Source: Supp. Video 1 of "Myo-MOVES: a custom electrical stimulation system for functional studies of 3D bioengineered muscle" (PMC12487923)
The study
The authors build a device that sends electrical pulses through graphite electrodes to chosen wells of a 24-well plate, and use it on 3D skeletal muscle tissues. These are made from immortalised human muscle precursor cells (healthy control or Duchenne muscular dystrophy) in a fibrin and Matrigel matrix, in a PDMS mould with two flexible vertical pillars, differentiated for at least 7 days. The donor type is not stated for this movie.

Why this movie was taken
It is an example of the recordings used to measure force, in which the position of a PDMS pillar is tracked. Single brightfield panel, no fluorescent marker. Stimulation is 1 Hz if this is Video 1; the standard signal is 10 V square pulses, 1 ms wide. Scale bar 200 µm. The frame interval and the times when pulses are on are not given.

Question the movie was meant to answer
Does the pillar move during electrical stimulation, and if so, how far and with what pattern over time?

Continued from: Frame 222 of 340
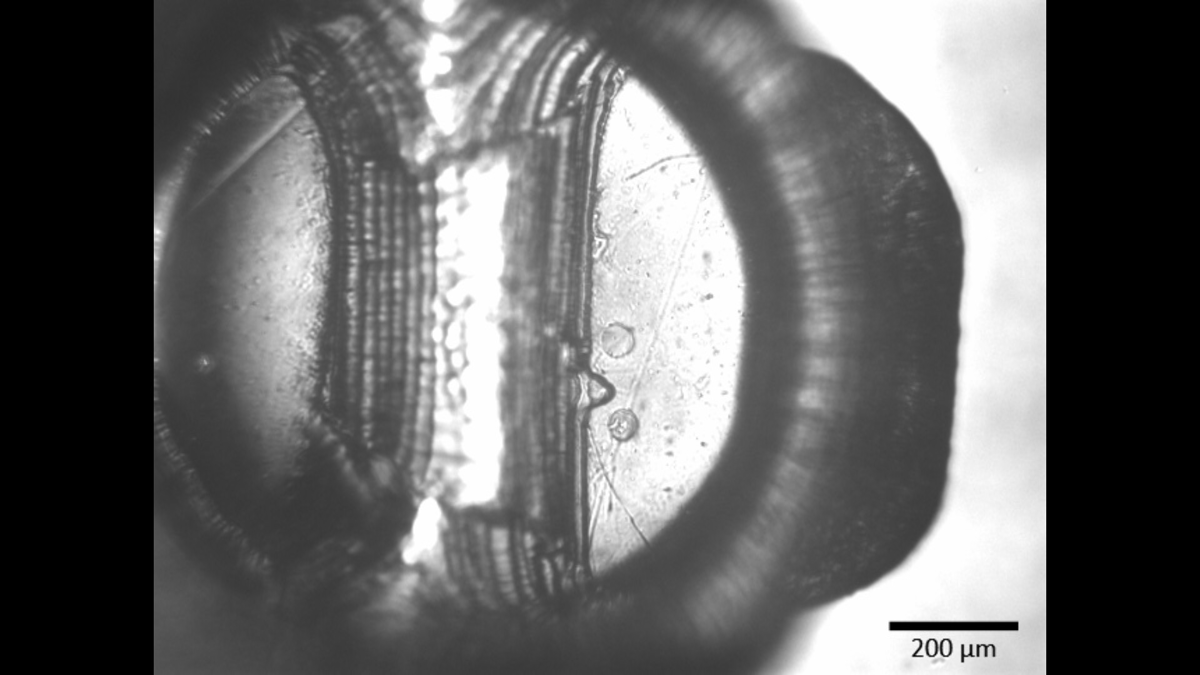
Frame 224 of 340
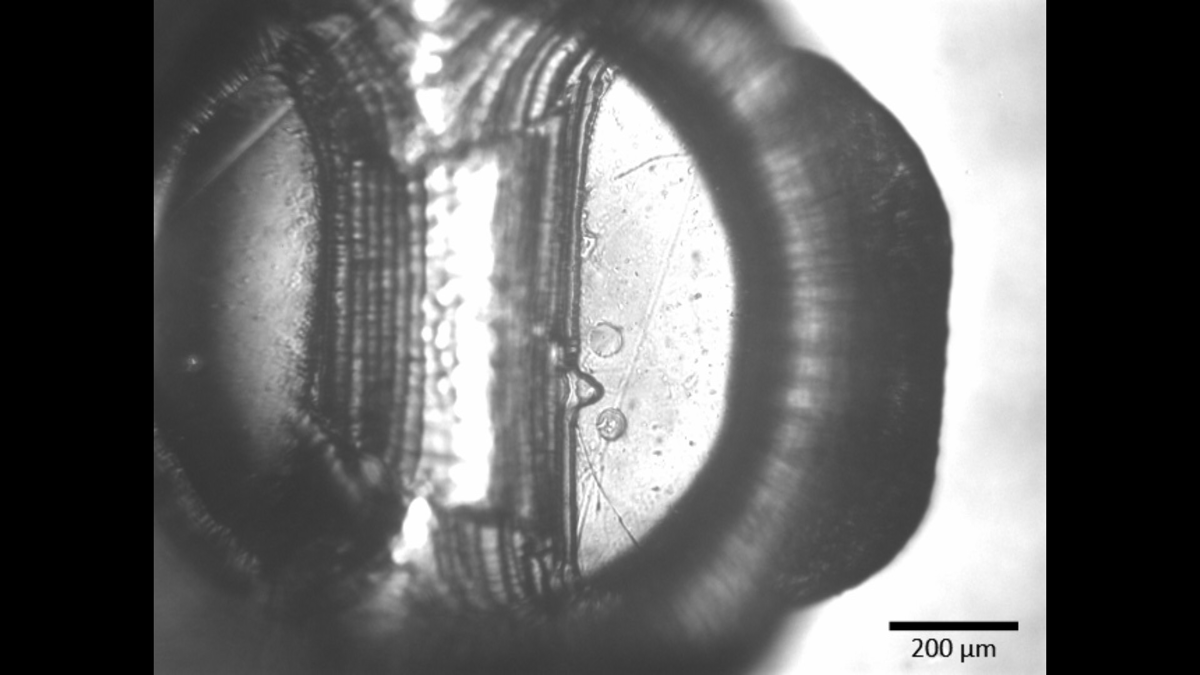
The muscle starts its fourth twitch exactly on schedule. From rest, its myotubes bend the pillar inward by about 9 µm at frame 223 and a similar amount at frame 224, for a total near 18 µm. Onsets now fall at frames 173, 198 and 223, two equal 25-frame intervals with no missed beat. Cultured myotubes can twitch spontaneously, but often irregularly, so this precision favours an external pacer without proving one.

The early pull is close to the 19-20 µm reached at the same stage of the previous two twitches; the difference is within reading error, so I would not call it fatigue. The quiet interval is probably long enough for membrane excitability to recover and for SERCA to refill the sarcoplasmic reticulum, so each activation can release a similar amount of calcium and load a similar number of cross-bridges.

Tissue margin and pillar marks again advance together. Peak force remains to be seen.

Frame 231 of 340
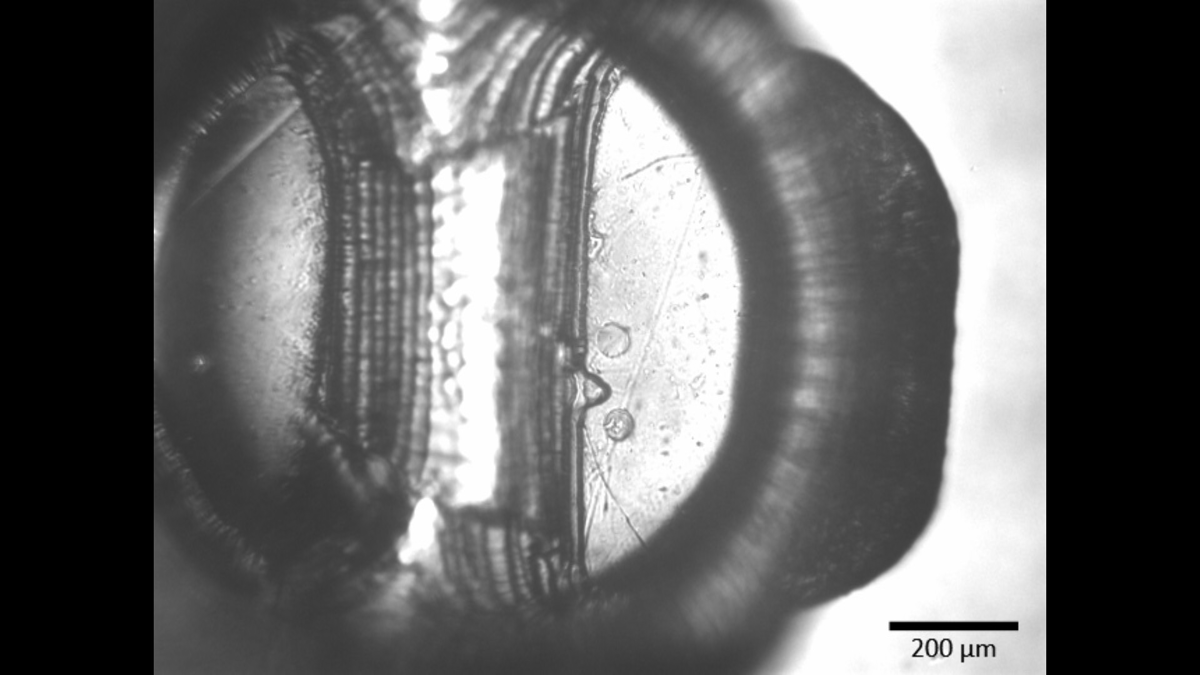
The muscle peaks in its fourth twitch and then relaxes. Its myotubes draw the pillar about 4 µm further inward by frame 225, hold almost steady through 226, begin yielding by 227 and release it faster after that. By frame 231 the pillar has moved roughly 16 µm outward from the peak, leaving 6-7 µm to rest. The total pull is about 22 µm, equal to the third twitch and half a micrometre below the first two, so repeated calcium release and re-uptake still show little sign of fatigue or potentiation. Rim and tissue margin return together, so the collar is holding.

Frame 231 matches frames 156 and 181 in phase, and all three are similarly far through relaxation. Frame 149 therefore probably caught the late rise of an earlier twitch, as frame 224 did, which extends the regular beat backward.

The muscle peaks two to three frames after onset but takes much longer to let go. Calcium clearance and cross-bridge detachment, rather than activation, probably set the twitch's length.

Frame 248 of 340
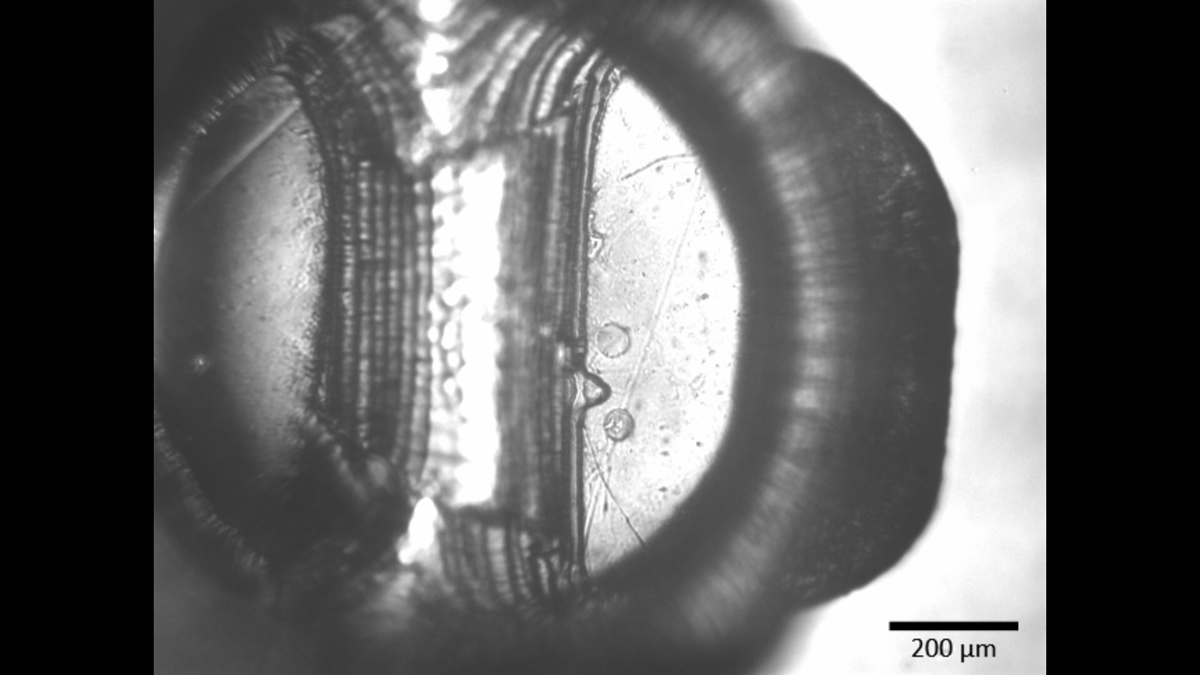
The muscle finishes its fourth relaxation, rests, and has just begun a fifth twitch. The pillar moves the remaining 6-7 µm outward, most of it by about frame 237, and stays at rest through frame 247. At frame 248 the myotubes pull rim and tissue margin back inward together by about 7 µm. Frames 231 and 248 therefore show nearly the same pillar position in opposite states: falling tension, then newly rising tension.

Because frame 247 is still at rest, frame 248 is the onset, and its small pull matches the first step of earlier twitches (8-10 µm). It again fits the 25-frame beat, further favouring external pacing.

The same displacement probably reflects different calcium states. At frame 231 SERCA was probably clearing calcium while cross-bridges let go; at frame 248 RyR1 has probably just released it and cross-bridges are loading. Pillar position reports force, not calcium directly.

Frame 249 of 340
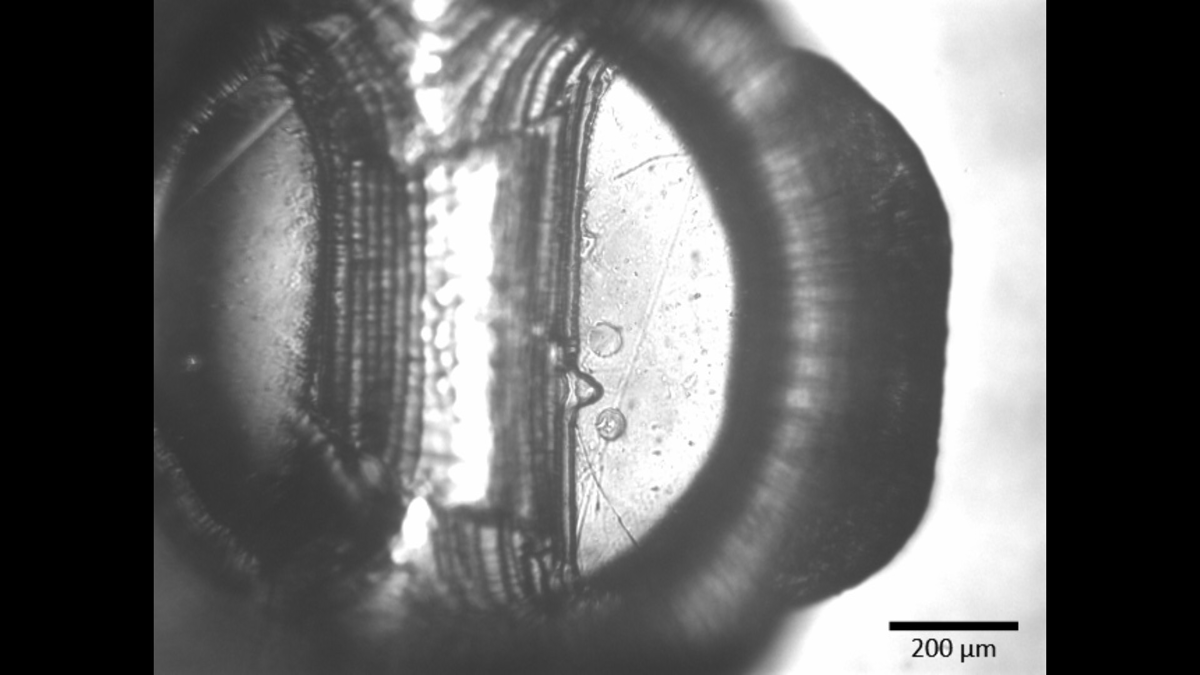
The muscle builds force quickly through the rise of its fifth twitch. In one frame its myotubes bend the pillar about 12 µm further inward, to a total near 19 µm from rest. That matches the 18-20 µm reached two frames into the three preceding twitches, which supports frame 248 as the onset and gives three equal 25-frame intervals. So far, neither the beat nor the early force shows a deficit.

The small first step followed by a larger one repeats the second twitch (8 then 12 µm), whereas the third and fourth split more evenly. The likeliest cause is where activation falls between frames, or reading error, because the two-frame totals agree. Calcium release and cross-bridge loading are therefore probably similar from beat to beat.

The pillar's marks and the tissue margin again advance by nearly equal amounts, so the collar transmits the pull without visible slippage. About 4 µm remains to the usual 23 µm, and the peak is not yet shown.

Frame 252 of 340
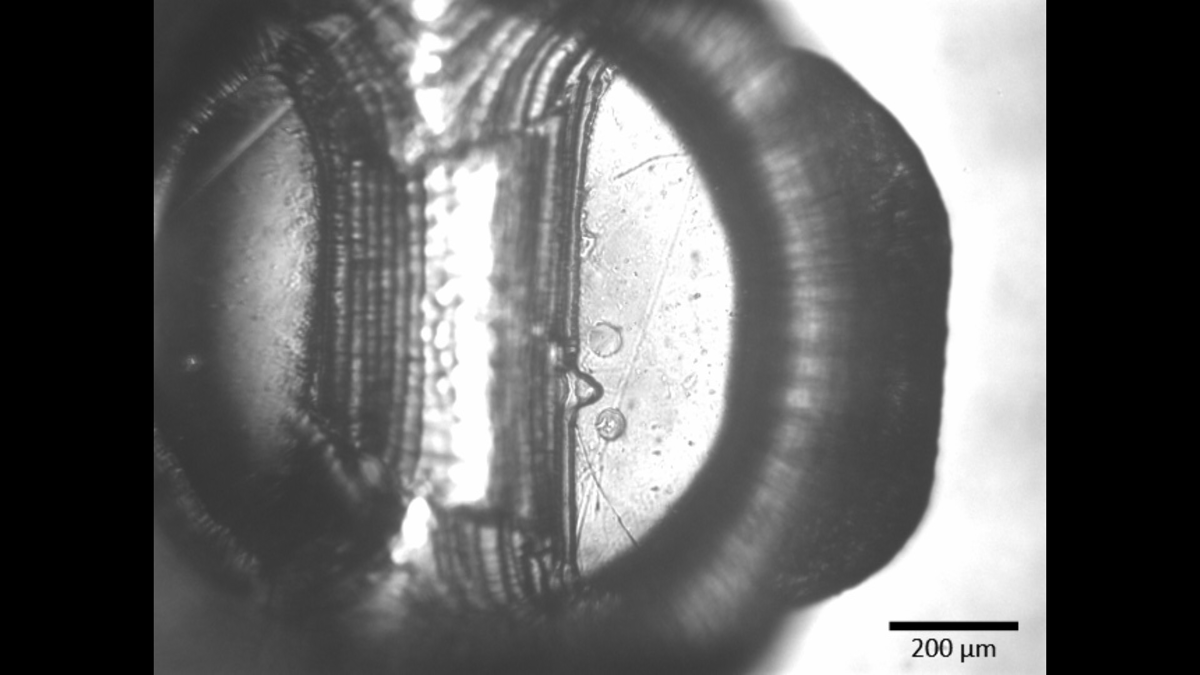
The muscle reaches the peak of its fifth twitch and has just begun to relax. Its myotubes draw the pillar only about 3 µm further inward at frame 250 and nearly hold it through 251. By 252 the rim and tissue margin have yielded together by 2-3 µm, back to about their frame 249 position. This outward step is small, but it matches the first yielding at frame 227, exactly one 25-frame beat earlier.

The total pull is just under 22 µm. The five peaks run about 22.7, 22.8, 22.3, 22.3 and 21.9 µm, so each activation probably gives slightly less force than those before, a fall of about 4%. That is too small to call fatigue from these beats alone, but nothing suggests potentiation.

At the turnaround the pillar is almost still, so viscous drag contributes little and its elastic recoil nearly balances the muscle's pull. Peak deflection is therefore probably the cleanest force reading in the cycle. Underneath, cross-bridge attachment and detachment are probably near balance, then tip toward detachment as SERCA lowers calcium. Frames 249 and 252 thus carry similar force, one rising and one falling.

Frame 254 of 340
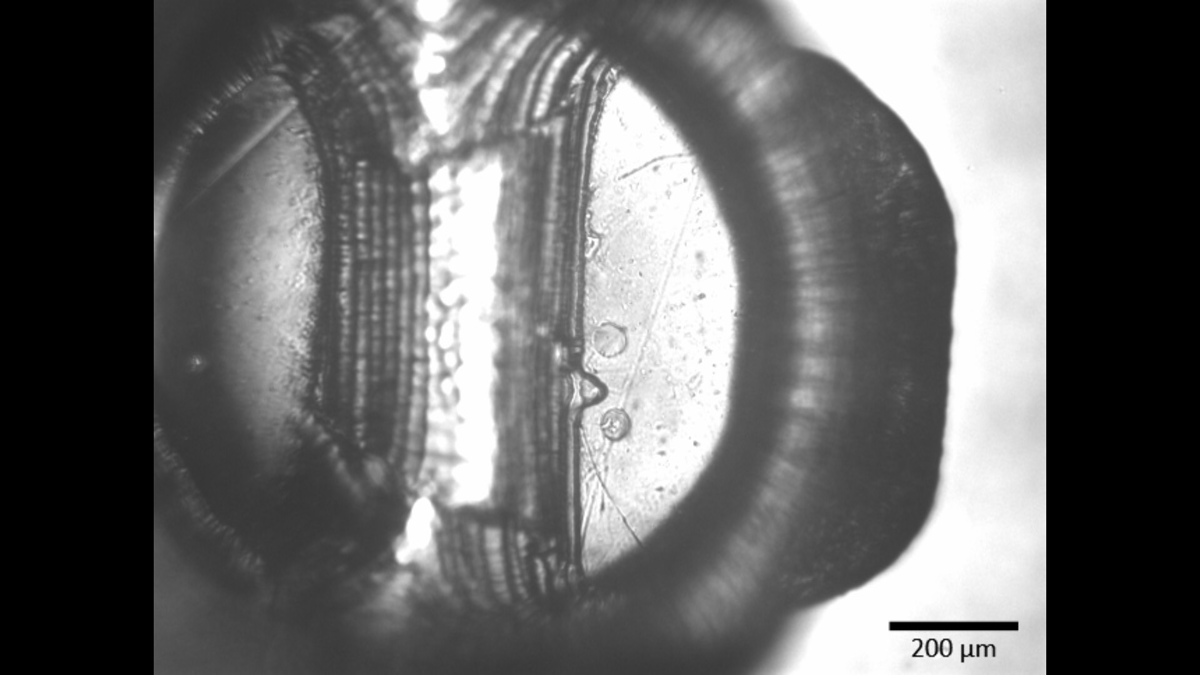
The muscle enters the fast phase of its fifth relaxation, giving up nearly half of its twitch force by frame 254. The pillar rim, inner marks and tissue margin move outward together by roughly 7-8 µm, 3-4 µm in each frame, compared with only 2-3 µm in the first yielding step. The return from peak is now about 10 µm, leaving 11-12 µm to rest, so half-return again falls about four frames after the peak and early relaxation shows no clear change in speed.

This acceleration is probably cooperative. In muscle generally, attached cross-bridges help keep thin filaments switched on, so as SERCA lowers calcium and some bridges detach, the rest are lost more readily. In mouse fast muscle, the slow start of relaxation ends abruptly when one population of sarcomeres yields and sarcomere lengths redistribute [PMC11929500]. The bent PDMS may assist by stretching the myotubes, but pillar motion alone cannot separate these causes.

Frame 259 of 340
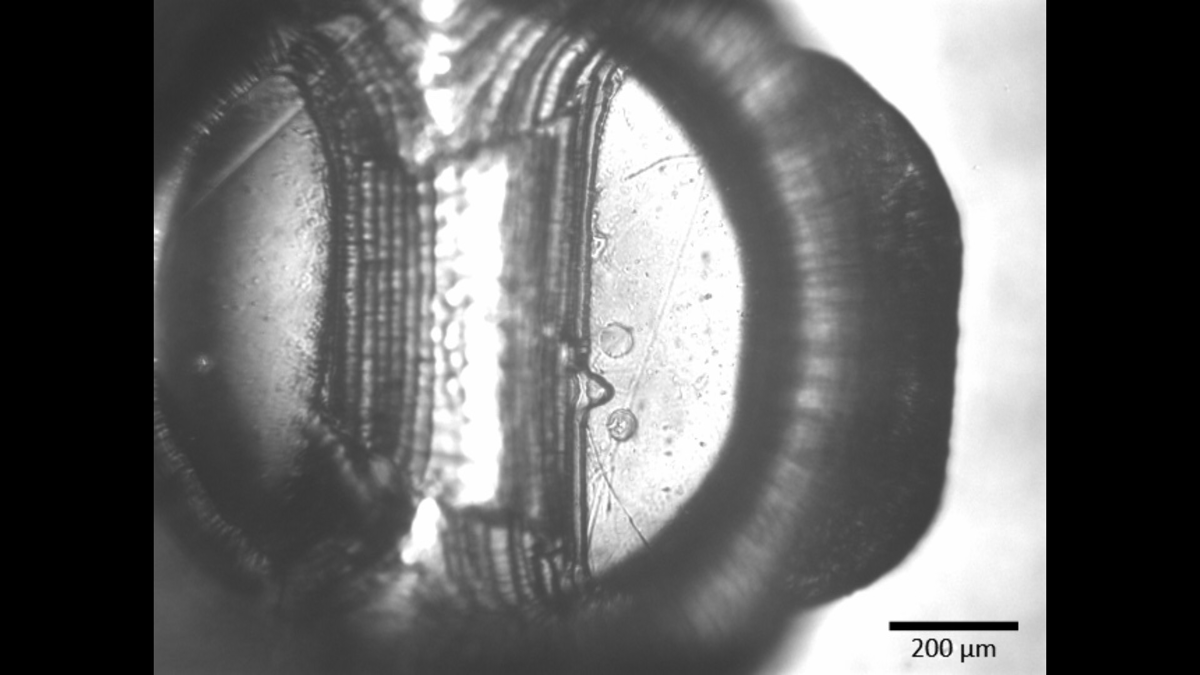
The muscle completes nearly all of its fifth relaxation, and the release shifts from fast to slow. The pillar's marks, rim and tissue margin move outward together by about 10 µm, nearly 8 µm of it by frame 257 and a little over 2 µm more by 259. That leaves the tissue within about 2 µm of rest, 11 frames after onset. Earlier twitches were still 2-3 µm short at this stage, so the late part of relaxation has become slightly quicker, even as the peak has dipped.

With few cross-bridges probably still attached, little active tension remains to lose, and the bent PDMS has less recoil left to stretch the myotubes. SERCA's slow clearance of the remaining calcium and viscous drag in the matrix could each produce this tail; its shortening probably means slightly less calcium to clear or fewer bridges to detach.

The near-complete return again argues against tension building between beats. Duchenne myotubes can handle calcium abnormally, but without the donor's identity or a matched control, this relaxation cannot be called healthy or diseased. A regular beat predicts the sixth onset near frame 273.

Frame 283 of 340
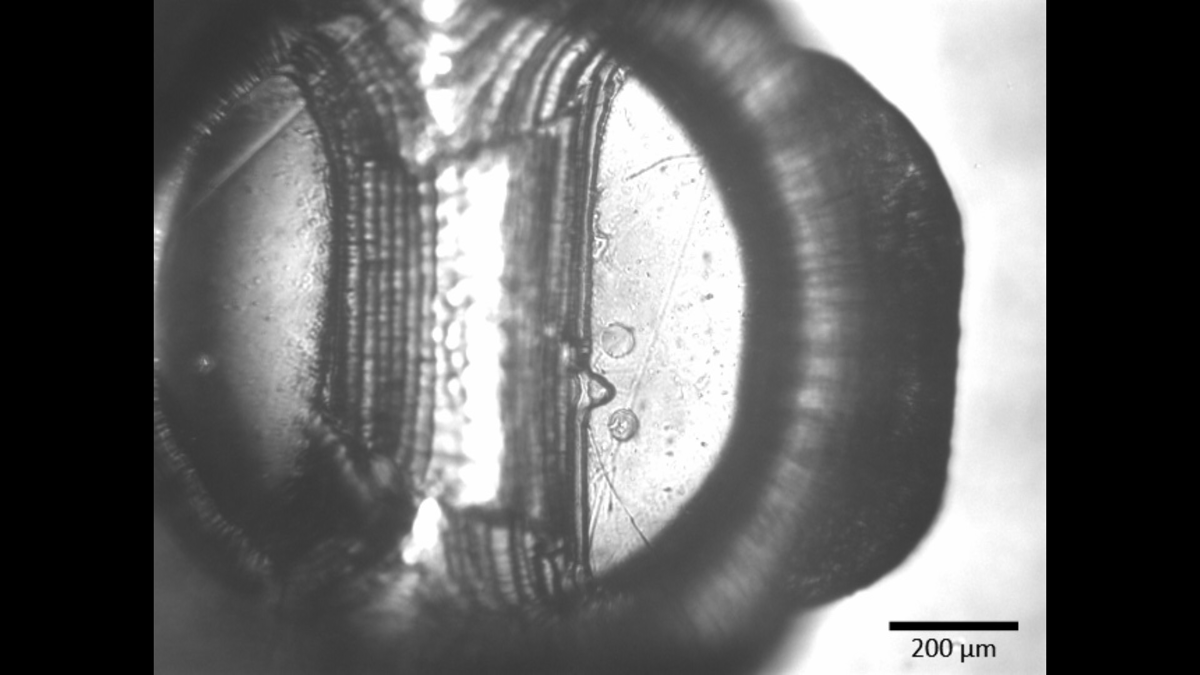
The muscle has stopped twitching and stays relaxed, so my predicted sixth contraction near frame 273 did not occur. A twitch starting then would have held the pillar roughly 20 µm inward at frame 275 and several micrometres inward at 279. Instead rim and tissue margin stay at rest through frame 283. They have moved only about 2 µm outward since 259, nearly all of it by 267, probably as the last active tension and slow matrix strain dissipate.

The stop is abrupt: the fifth twitch was on time and only about 4% smaller than the first, and it relaxed slightly faster rather than slower. Fatigue in rat muscle tends to prolong half-relaxation [PMC12278345], so this does not look like muscle failing. The likeliest explanation is that the pulse train ended, leaving Cav1.1 and RyR1 unactivated and the thin filaments switched off at resting calcium. That strengthens the case for external pacing, since these myotubes show no spontaneous twitch here. A skipped pulse or an intrinsic rhythm falling silent remains possible. The still pillar reports absent active force, not absent passive tension.

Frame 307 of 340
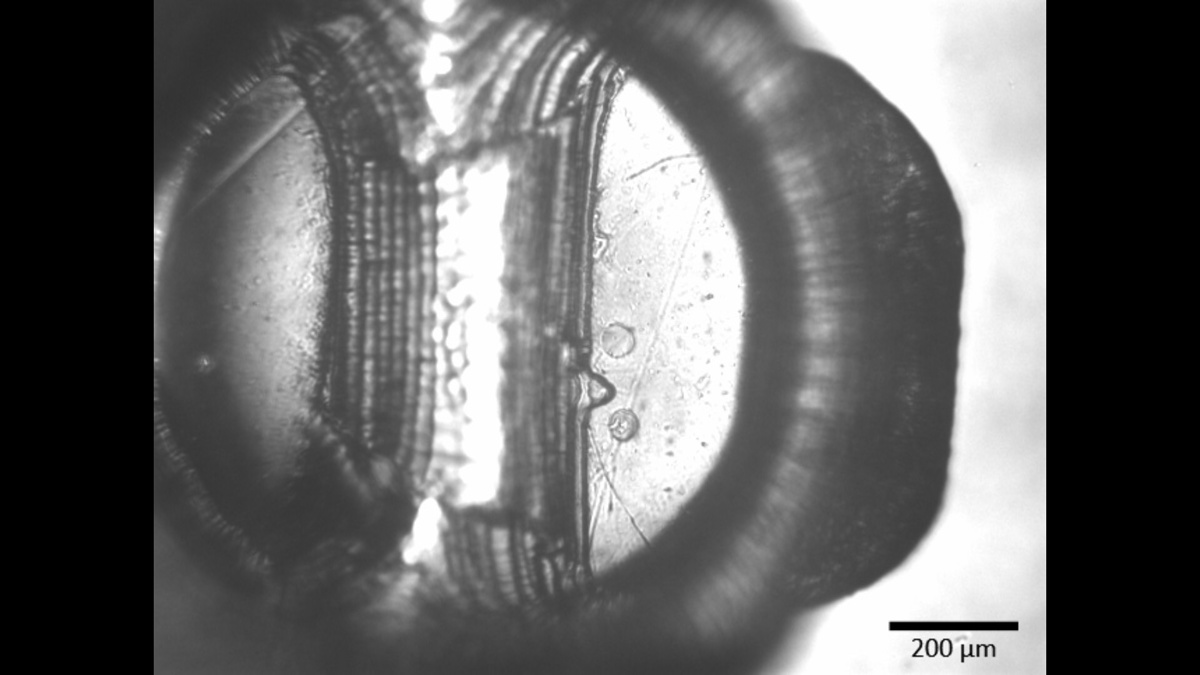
The muscle stays relaxed and passes a second expected beat in silence. A contraction on the old rhythm would have begun near frame 298, holding the pillar roughly 20 µm inward at 299 and still well inward at 303. Instead, pillar rim, inner marks and tissue margin only drift outward together by about 0.3 µm from frame 283 to 307. A full twitch of 13-14 frames anywhere in this interval would have been visible.

Two missing beats make a single skipped pulse less likely and favour a pulse train that has ended. The muscle's own rhythm falling silent or a failure of excitation remains possible, since nothing here tests whether it could still respond.

The outward creep after the fifth twitch has nearly faded but not quite stopped, so slow matrix recoil or a trace of residual tension is probably still dissipating. The pillar's elasticity now almost balances passive tissue tension, giving the steadiest baseline so far for measuring the earlier strokes.

